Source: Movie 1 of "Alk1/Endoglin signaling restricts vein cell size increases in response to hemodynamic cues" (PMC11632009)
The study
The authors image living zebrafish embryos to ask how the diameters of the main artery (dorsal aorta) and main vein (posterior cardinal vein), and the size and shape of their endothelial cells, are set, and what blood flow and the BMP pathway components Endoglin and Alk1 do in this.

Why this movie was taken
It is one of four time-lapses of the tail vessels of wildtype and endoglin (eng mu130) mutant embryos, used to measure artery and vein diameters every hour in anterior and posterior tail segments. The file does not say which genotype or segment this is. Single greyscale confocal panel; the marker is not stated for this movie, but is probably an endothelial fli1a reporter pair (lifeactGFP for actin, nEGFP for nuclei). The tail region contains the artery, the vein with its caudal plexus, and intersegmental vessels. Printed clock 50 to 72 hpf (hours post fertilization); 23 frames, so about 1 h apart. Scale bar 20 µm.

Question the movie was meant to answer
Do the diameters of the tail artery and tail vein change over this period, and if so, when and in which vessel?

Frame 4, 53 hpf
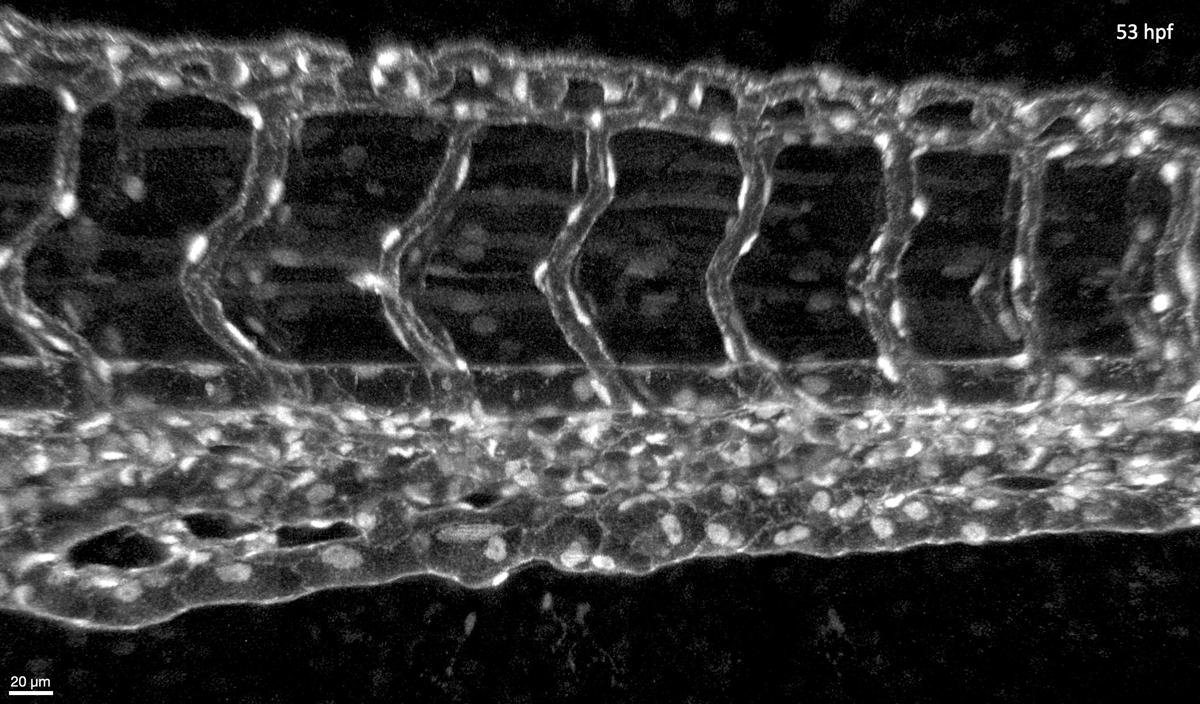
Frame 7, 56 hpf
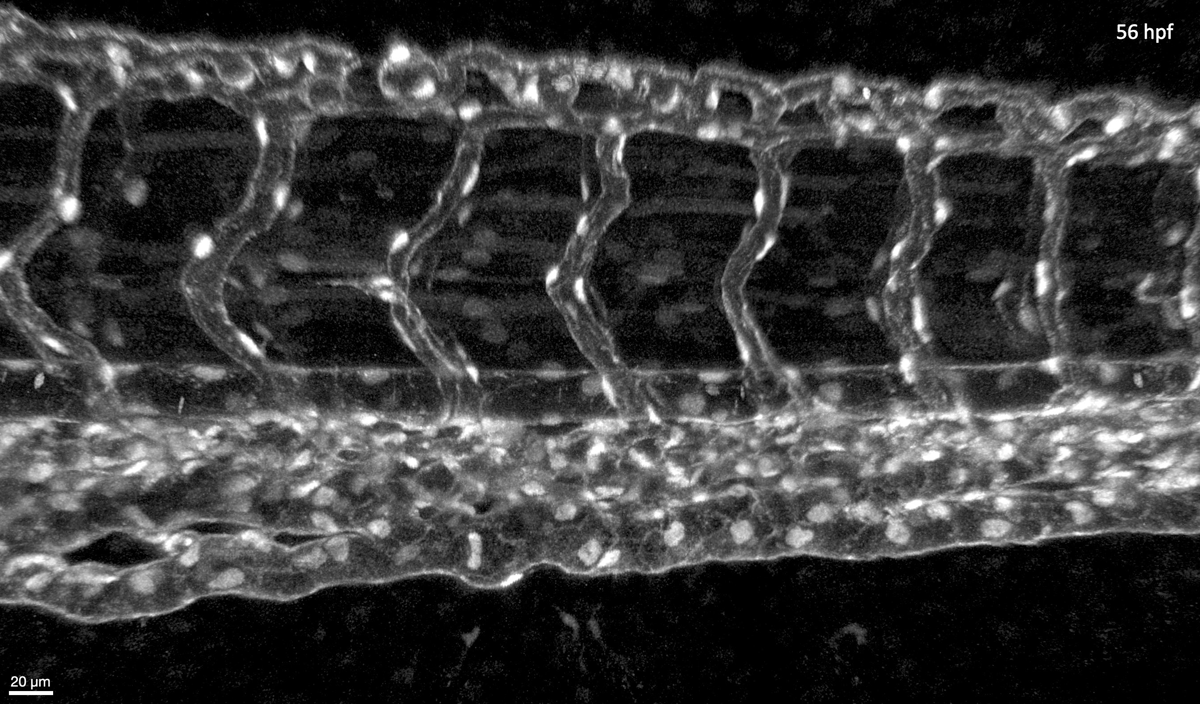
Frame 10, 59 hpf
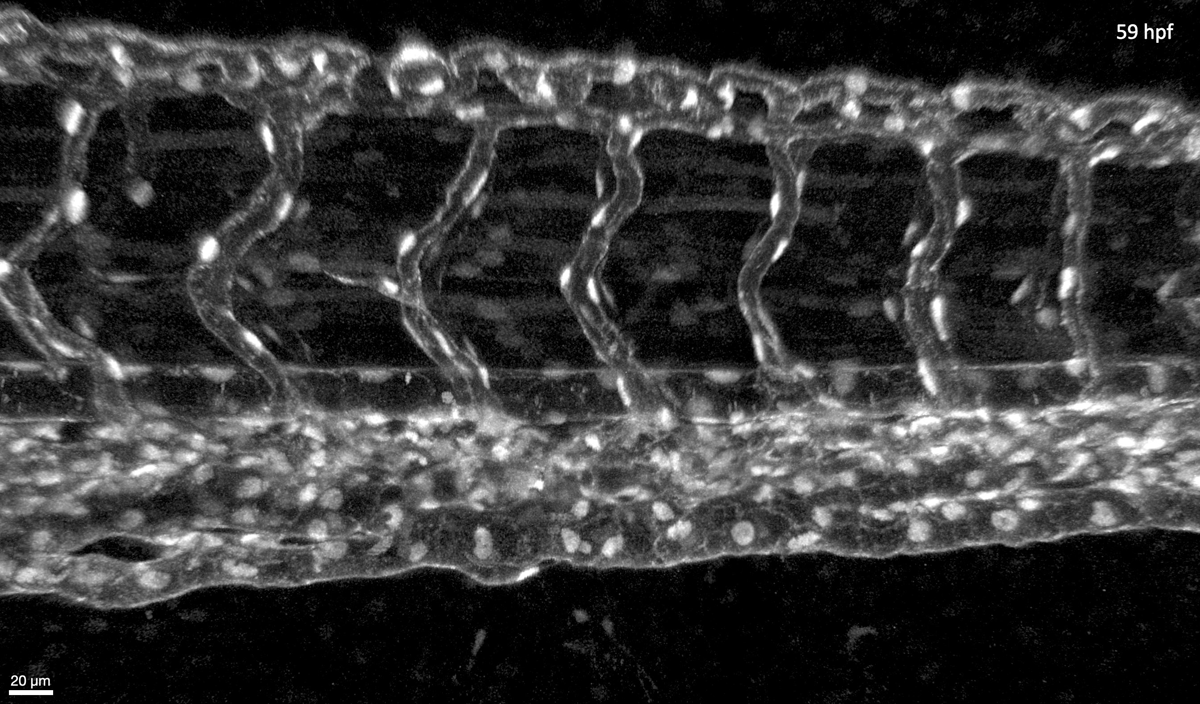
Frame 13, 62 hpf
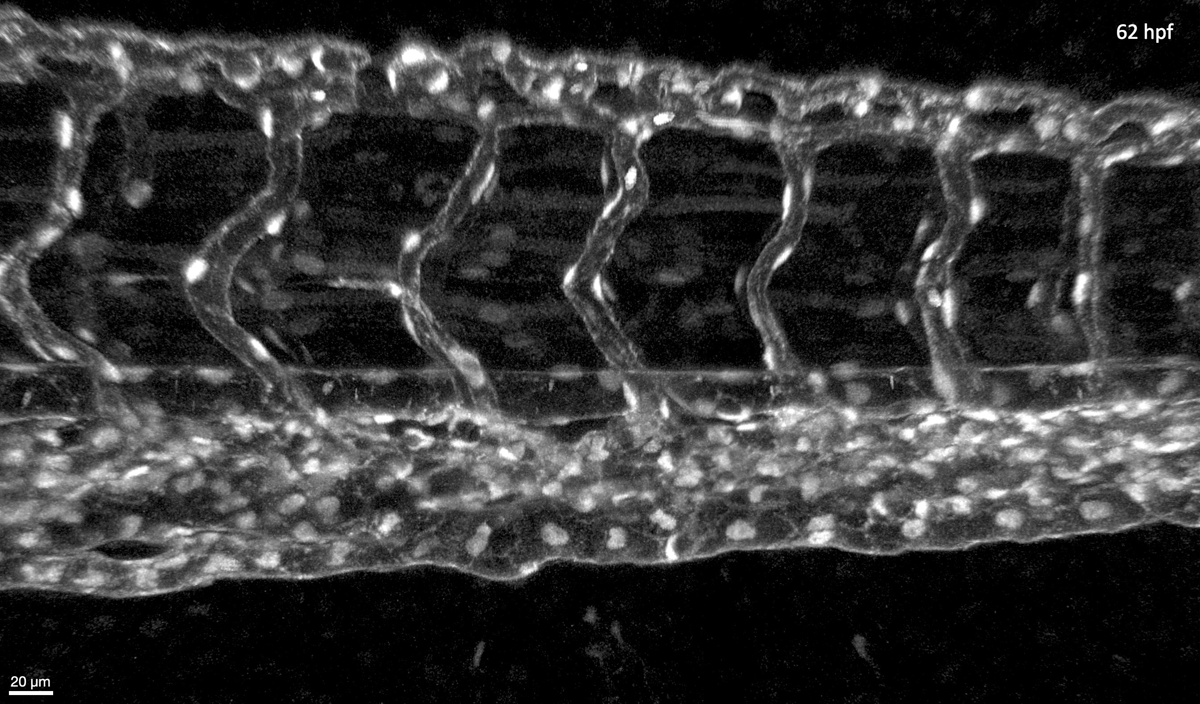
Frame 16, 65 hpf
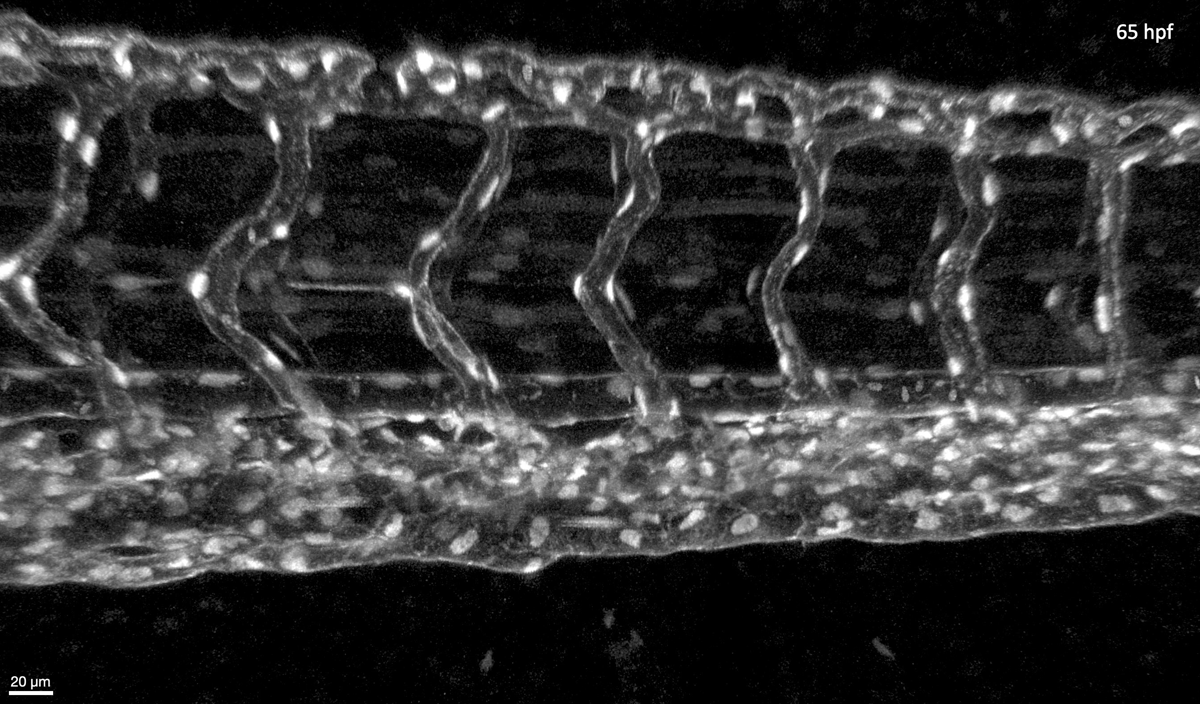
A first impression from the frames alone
Dark spaces open and persist between artery and vein, crossed by bright strands. Frames: small pockets under the mid-segment aortic floor become long dark spaces, especially after about 62-64 hpf, with a few bright strands across them. They grow as the floor rises. Inference: the shrinking artery may be peeling away from the vein, leaving tethers, or an unlabelled venous lumen may be opening. If they are tissue spaces, a depth measured from the aortic floor overestimates the vein.

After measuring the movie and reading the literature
Unlabelled spaces open beneath the zebrafish tail artery
Between two and three days of development, dark gaps without blood-vessel label opened under the tail artery clearly in two of four filmed fish tails, one with a narrowing and one with a widening artery; they are most likely ordinary tissue space, but this was not tested with dye.

What would settle this, dye injection, cross-sections and a tissue marker, cannot be done on single-channel projections, so the nature and cause of the spaces are inferred.

The spaces themselves are seen. In this movie, dark area hugging the aortic floor rises from nothing at 50-52 h to about 190 um2 at 62 h and 1,290 um2 at 72 h, under half the traced artery. Three segments open at different hours, from about 54 to 64 h. Signal there falls six- to ten-fold in the two segments measured while the plexus stays as bright, so bleaching does not explain it. A strut and bright bridges cross the space; whether they carry load is untested.

The late gaps are probably tissue. At 72 h they are darker than the aortic lumen in three of three segments, clearly in one and modestly in two; a lumen should be greyed by its labelled walls. Against this, the early pockets are not darker than the lumen, and the gaps stay brighter than holes inside the plexus. The paper's stills show the same cleft outside the vessel outlines, in sibling trunk and tail at 72 hpf. This compartment, the sub-aortic space with its stromal cells, is known from younger embryos (PMC9977867).

The peeling idea is only partly supported. Here the artery narrows from 21 to 16 um as the gap grows, and the two are inversely related in three of three segments. Yet in MOESM2 the gap grows to about 450 um2 while the artery widens from 19 to 24 um, with positive correlations in three of three segments; in MOESM3 the artery narrows strongly with only slits; MOESM4 has almost none. So clear gaps occur in two of four movies, and narrowing does not track them across embryos. MOESM2's local artery traces are noisy, and one method reads narrowing in one segment. Withdrawal of the plexus is a candidate; how much is floor rise and how much plexus descent differed between methods. Sample rotation cannot be excluded without the stack.

The measurement concern does not hold for the publication: Figure 5 brackets the artery and ventral caudal vein separately. Figures 1b and 3b contain the cleft without comment in passages read; Figures 2 and 4 were not opened, and Supplementary Figures 5 and 6 were unavailable.

In sum: a real but anatomically ordinary change. New is only its time course and its appearance under one widening artery, in one embryo per condition with genotype inferred.

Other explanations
Identity rivals. Venous or lymphatic lumen: about 10%; elongated shape and bright borders for it; late darkness and Figs 1b/3b against; no dye test. Focus, rotation or projection change moving lateral plexus cells out of the slab: about 10% as main cause; the roof does drift about 10 px; sharp floor and struts, stable plexus brightness and the cleft in independent stills argue against, but no z-stack was available to exclude it. Bleaching or display scaling: <3%. 
Cause rival. Peeling by the shrinking artery alone: about 20%; the largest growth (66-72 h) coincides with narrowing in this movie, while MOESM2 (gap under a widening artery) and MOESM3 (artery 18.2 to 10.0 um, only slits) speak against it. The MOESM2 objection has its own weakness: in its segment x60-180 the peak method reads 18.2 to 9.1 um (probably a lost floor) where the column method reads 12.3 to 17.7, and x830-890 rises then falls back (14.1, 23.6, 18.6). 
Strands as tethers under load: untested; they may equally be intersegmental-vein roots, other fli1a-positive cells or vessel connections.

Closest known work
Nearest: PMC9977867 (opened, keyword passages): names the sub-aortic space and shows sclerotome-derived stromal cells in it, in contact with aorta and vein, mainly trunk at 26-36 hpf, plus stromal cells of the caudal tissue. Same compartment; earlier stage. Left as new: only the time course of an unlabelled gap at 54-72 hpf in the tail, and its presence under one widening artery. 
PMC11392406 (opened, keyword passages): aortic narrowing 48-72 hpf and its failure without Endoglin; same artery change, no such space in passages read. 
PMC7644104 and PMC8564058 (abstracts only): perivascular fibroblasts; plexus constriction through LPA6-ROCK. Leads, not tests. 
Eight searches of openly licensed papers found no measurement of this gap over time.

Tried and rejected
Peak profiles lost the floor in places, often returned gap height 0 where a gap is visible, and stopped with an error in MOESM3. The column method stopped before MOESM4, and one MOESM3 segment sat at its 10 um lower limit and is not used. Area in a check selects pixels by darkness, so its gap medians cannot prove darkness and are not used for that. The vein-lumen window left the vein after 62 h. Floor rise against plexus descent: for x550-600, a check gives floor 19.5 to 12.7 um and plexus top 20.5 to 27.7 um from the roof; for x215-285, a check gives nearly all floor rise; left undecided. A check failed on import.

